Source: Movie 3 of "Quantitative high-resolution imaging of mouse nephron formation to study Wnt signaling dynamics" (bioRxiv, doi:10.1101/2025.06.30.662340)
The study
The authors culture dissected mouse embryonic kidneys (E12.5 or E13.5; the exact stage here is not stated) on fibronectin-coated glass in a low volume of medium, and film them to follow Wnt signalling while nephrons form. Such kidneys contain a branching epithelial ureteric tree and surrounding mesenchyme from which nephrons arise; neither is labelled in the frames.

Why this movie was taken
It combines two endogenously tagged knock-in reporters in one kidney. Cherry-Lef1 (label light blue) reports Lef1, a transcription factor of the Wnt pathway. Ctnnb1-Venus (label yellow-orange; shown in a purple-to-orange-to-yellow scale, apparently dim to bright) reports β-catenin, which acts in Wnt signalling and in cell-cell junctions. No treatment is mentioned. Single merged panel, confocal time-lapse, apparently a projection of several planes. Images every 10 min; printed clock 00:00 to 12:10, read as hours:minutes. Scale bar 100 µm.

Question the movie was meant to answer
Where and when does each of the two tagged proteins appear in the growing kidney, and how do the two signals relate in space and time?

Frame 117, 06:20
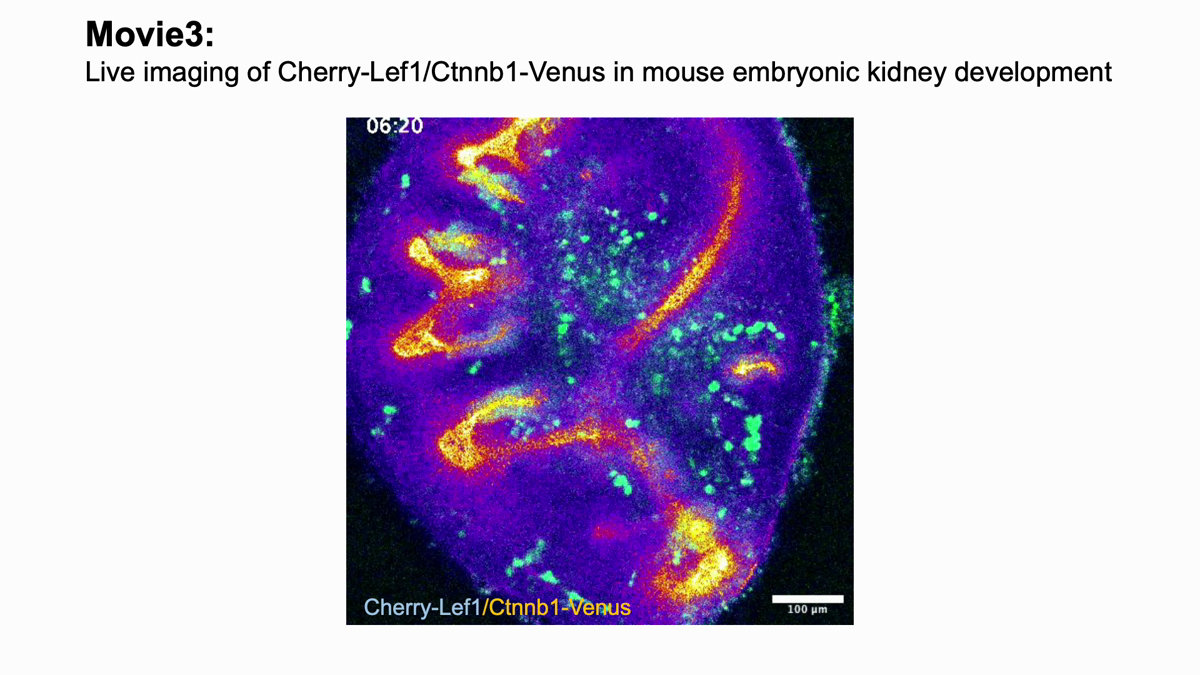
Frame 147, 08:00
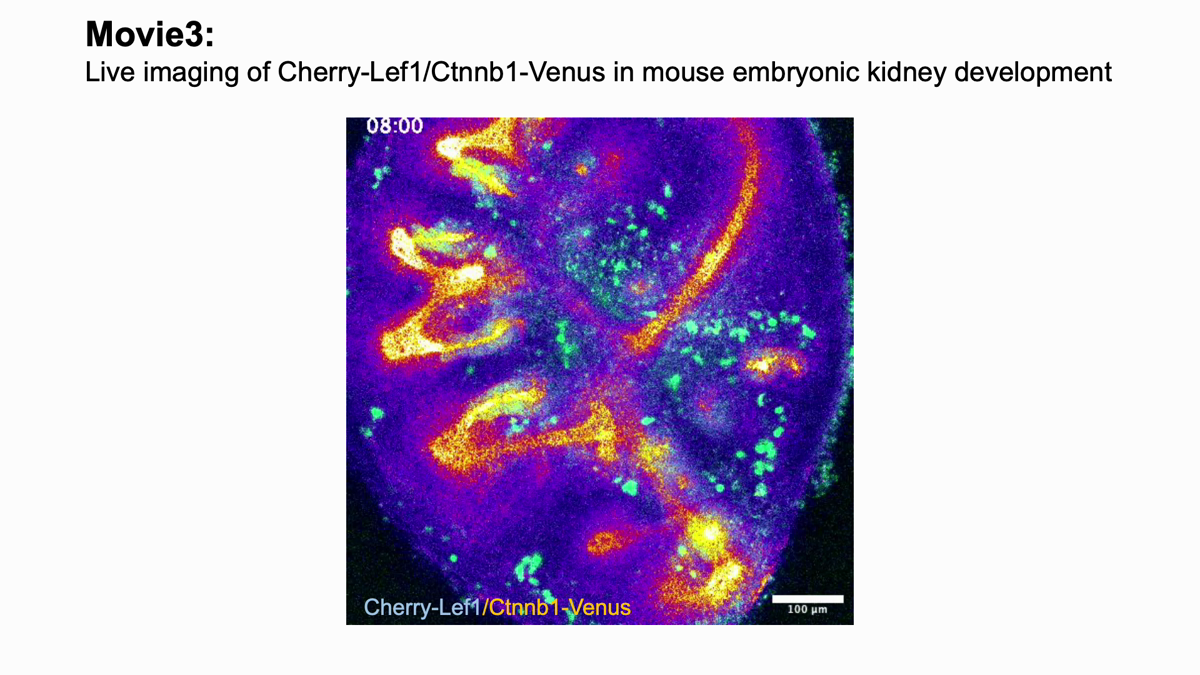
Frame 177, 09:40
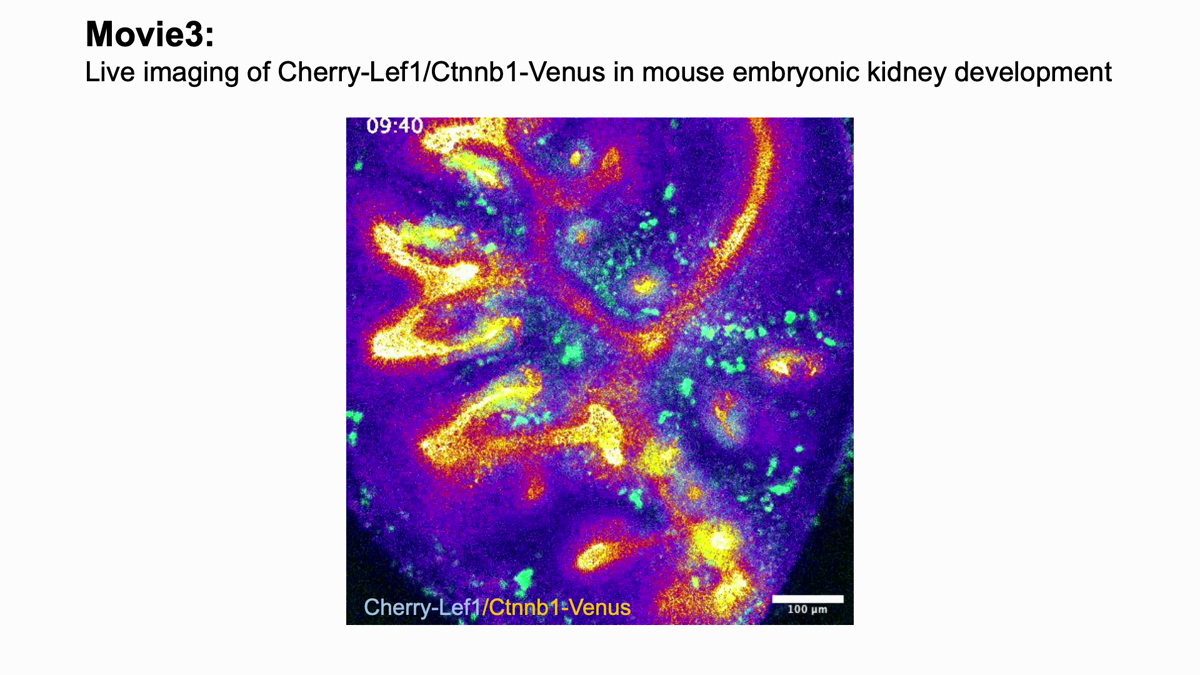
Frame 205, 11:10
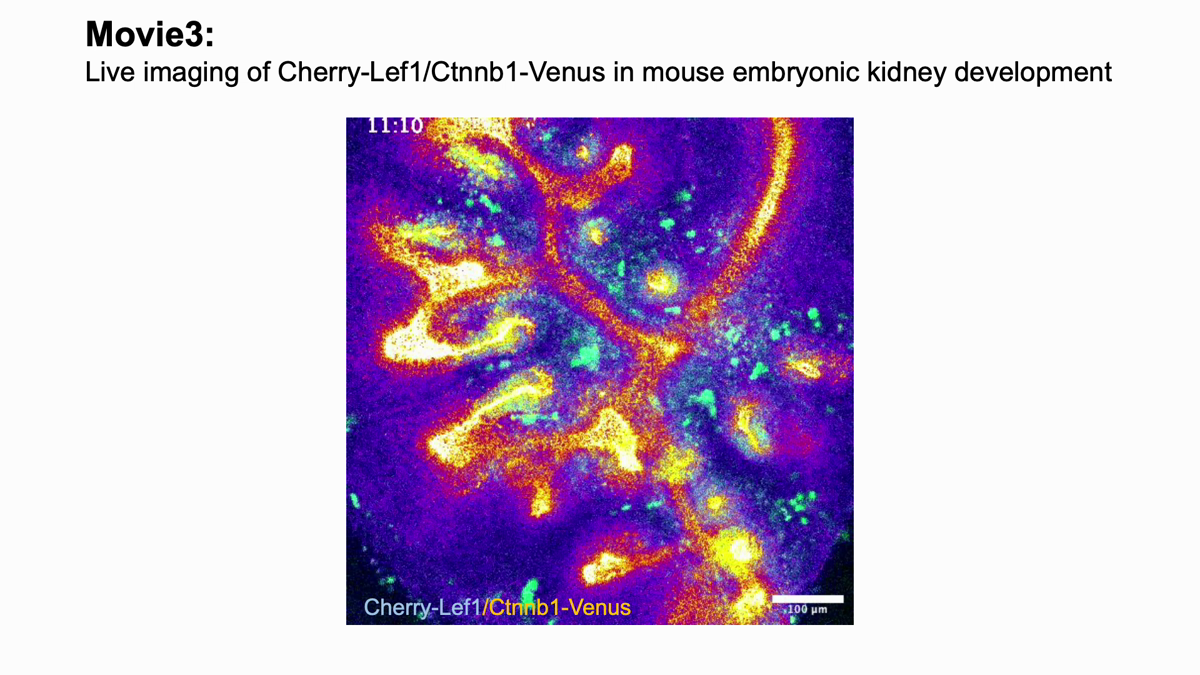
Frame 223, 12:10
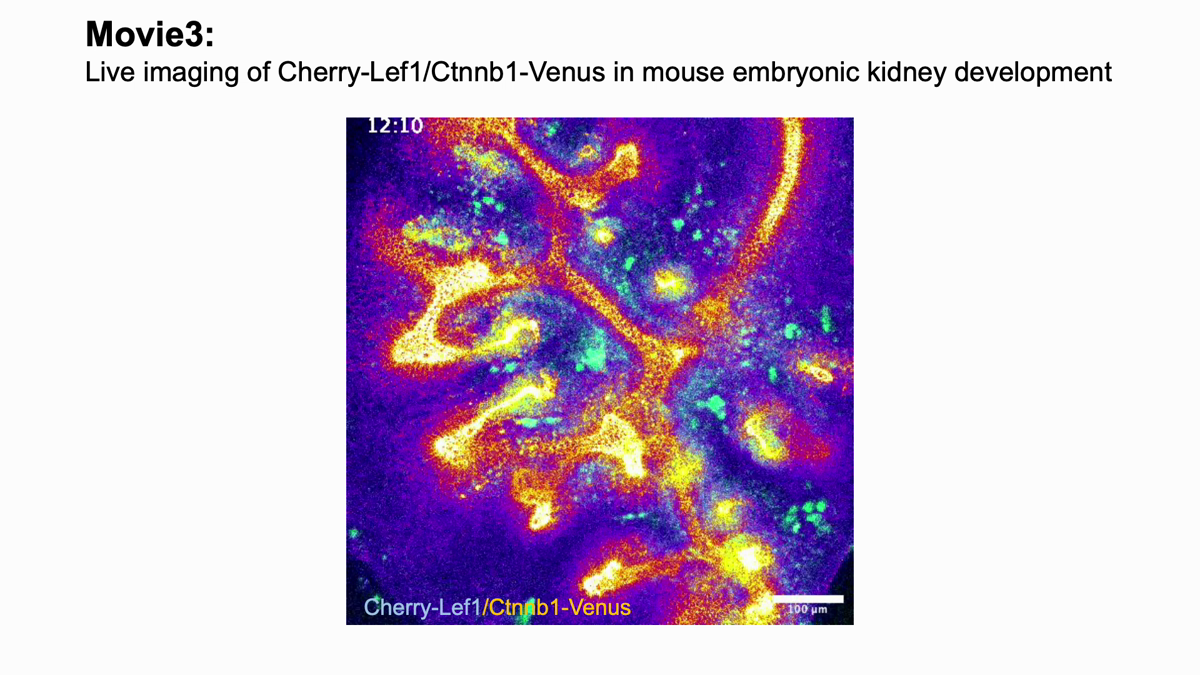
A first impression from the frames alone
Lef1 becomes one-sided in the elongating nephron, next to an emerging β-catenin-rich area. Seen: Lef1 first forms a broad halo around a weak core. As the β-catenin core brightens and lengthens, Lef1 is concentrated along one end and one flank. A diffuse Ctnnb1-Venus area grows in beside the nephron on its far side. Inference: if that area is a ureteric tip, the nephron may be polarising toward it instead of toward the nearby trunk, giving a live view of distal Lef1 patterning. Tilt of a symmetric shell could produce the same asymmetry.

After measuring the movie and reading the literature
A young nephron turns Lef1-rich at one end
In a cultured mouse kidney, one young nephron ends up with nearly twice as much Lef1 at the end facing away from the ureteric trunk as at the other, while an unidentified beta-catenin patch brightens beside it; this fits gradients already published, and the flattened movie cannot show which end is distal or whether the patch matters.

What cannot be tested comes first. Deciding which end of this nephron is distal, and whether its neighbour is a ureteric tip, needs the z-stack and markers. Neither is available.

A new nephron forms beside the branching ureteric tree, and its distal end will join the tree. Lef1 reports Wnt activity there. The first reader saw one nephron become Lef1-rich on one side as a beta-catenin area appeared nearby.

Movies 1 and 2 are the unmixed channels of the same kidney. In this one nephron the late difference between ends is real: Lef1 is 1.66-1.93 times stronger at the lower-right end by 12 h, in 4 of 4 sampling placements made without using Venus. When it starts depends on the frame. Centred on the Venus core it is present at 7.3 h; tracked on Lef1, the ends are about equal or reversed at 7.3-8.0 h. A one-sided flank is not supported, since the brighter flank changes.

The patch is real too. Its Venus signal rises from 29 to 79 while mesenchyme stays at 24-27, and its Lef1 is low. Ureteric bud lacks Lef1, so a tip fits, but a nephron limb also could.

Venus appears first at the upper-left end, by 1.0-2.5 h at fixed thresholds in 4 of 4 placements. In the paper Venus starts distally and the Lef1 peak later moves medially, and Movie 4 broadly agrees. Read that way, this nephron's distal end faces the trunk and Lef1 has moved away from it, the reverse of the first reader's proposal. Read by Lef1 alone, the lower-right end is distal and faces the patch. The images do not decide, and tilt in a projection of planes 8 um apart could contribute to both signals.

Evidence against a role for the patch: the one other nephron with a Venus strip beside it keeps Lef1 on the far side, and Lef1 asymmetry does not clearly follow the patch. Evidence against generalising the Venus order: the two loop nephrons did not show it, though that test was poorly centred. Offset size is no greater than at random points.

Lindstrom et al. reported the distal-high Wnt gradient live with another reporter, and the source paper plots Lef1 along other nephrons. What remains new is a single unmarked nephron.

Verdict: late end asymmetry and patch seen in 1 of 1; cause and polarity untested; a new case of a known gradient, of modest interest.

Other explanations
(1) First reader's reading, Lef1-rich end distal and facing a new ureteric tip: about 0.3. For: Lef1 is highest near the ureteric bud in the paper's young nephrons; patch lies at 15-22 deg, on the general side of the Lef1-rich end, and is Lef1-low as ureteric bud should be. Against: reversed Venus order; upper-right nephron points away from its strip; patch unidentified; Lef1 asymmetry is not clearly later than the patch. Causation untested.
(2) Tilt or depth in a maximum projection of planes 8 um apart in a flattening kidney: about 0.3 as main cause. For: axis turns 54 deg, onset depends on the frame, sector ratio falls late. Against: end ratio of 1.66-1.93 at 12 h in 4 of 4 placements with opposite Venus order.
(3) Patch is a nephron limb or blur, not a tip. For: Venus contour is continuous round a dark hole from 10 h. Against blur: 72-78 um away, reference flat. A limb is not excluded.
(4) Bleed-through: Venus-rich trunks are dark in Lef1; unlikely.

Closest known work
Nearest: source preprint 10.1101/2025.06.30.662340 (opened): same reporters, states and plots the Lef1 gradient and its shift. PMC4337611 (Lindstrom 2015, opened at passages): TCF/Lef::H2B-GFP highest at the distal end joining the ureteric bud, spreading proximally in time-lapse; Lef1 antibody follows the gradient; differs in reporter and has no patch. PMC13370208 (opened at passages): ETV4/5 in distal nephron and connection; no live Lef1. Georgas 2009 (not opened; reference): distal RV fusion to the tip. PMC6503981 (abstract only): zebrafish lef1 and fusion. Left as new: only this single nephron with its Venus order and neighbouring patch.

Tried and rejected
Centroid offset size: random points score higher. 55 um window: direction unstable. Flank test: inconsistent. First Venus-order test used a tracker centred on bright Venus and was biased, so it was repeated without Venus, and the order held. Eight-sector opposed-pair test: came out against me for the target (Venus higher on the Lef1-poor side in 0 of 30 frames), but its centre sat at the nephron edge and the poor sector lay outside it (Lef1 14), so it is not valid there. In the same test the two loop nephrons also had Venus on the Lef1-rich side (29-30 of 30 frames), so the reversed order is not shown in any other nephron. Lower-trunk track jumped before 9.7 h. Matplotlib colour maps fitted Venus poorly. Brightfield did not resolve the patch.

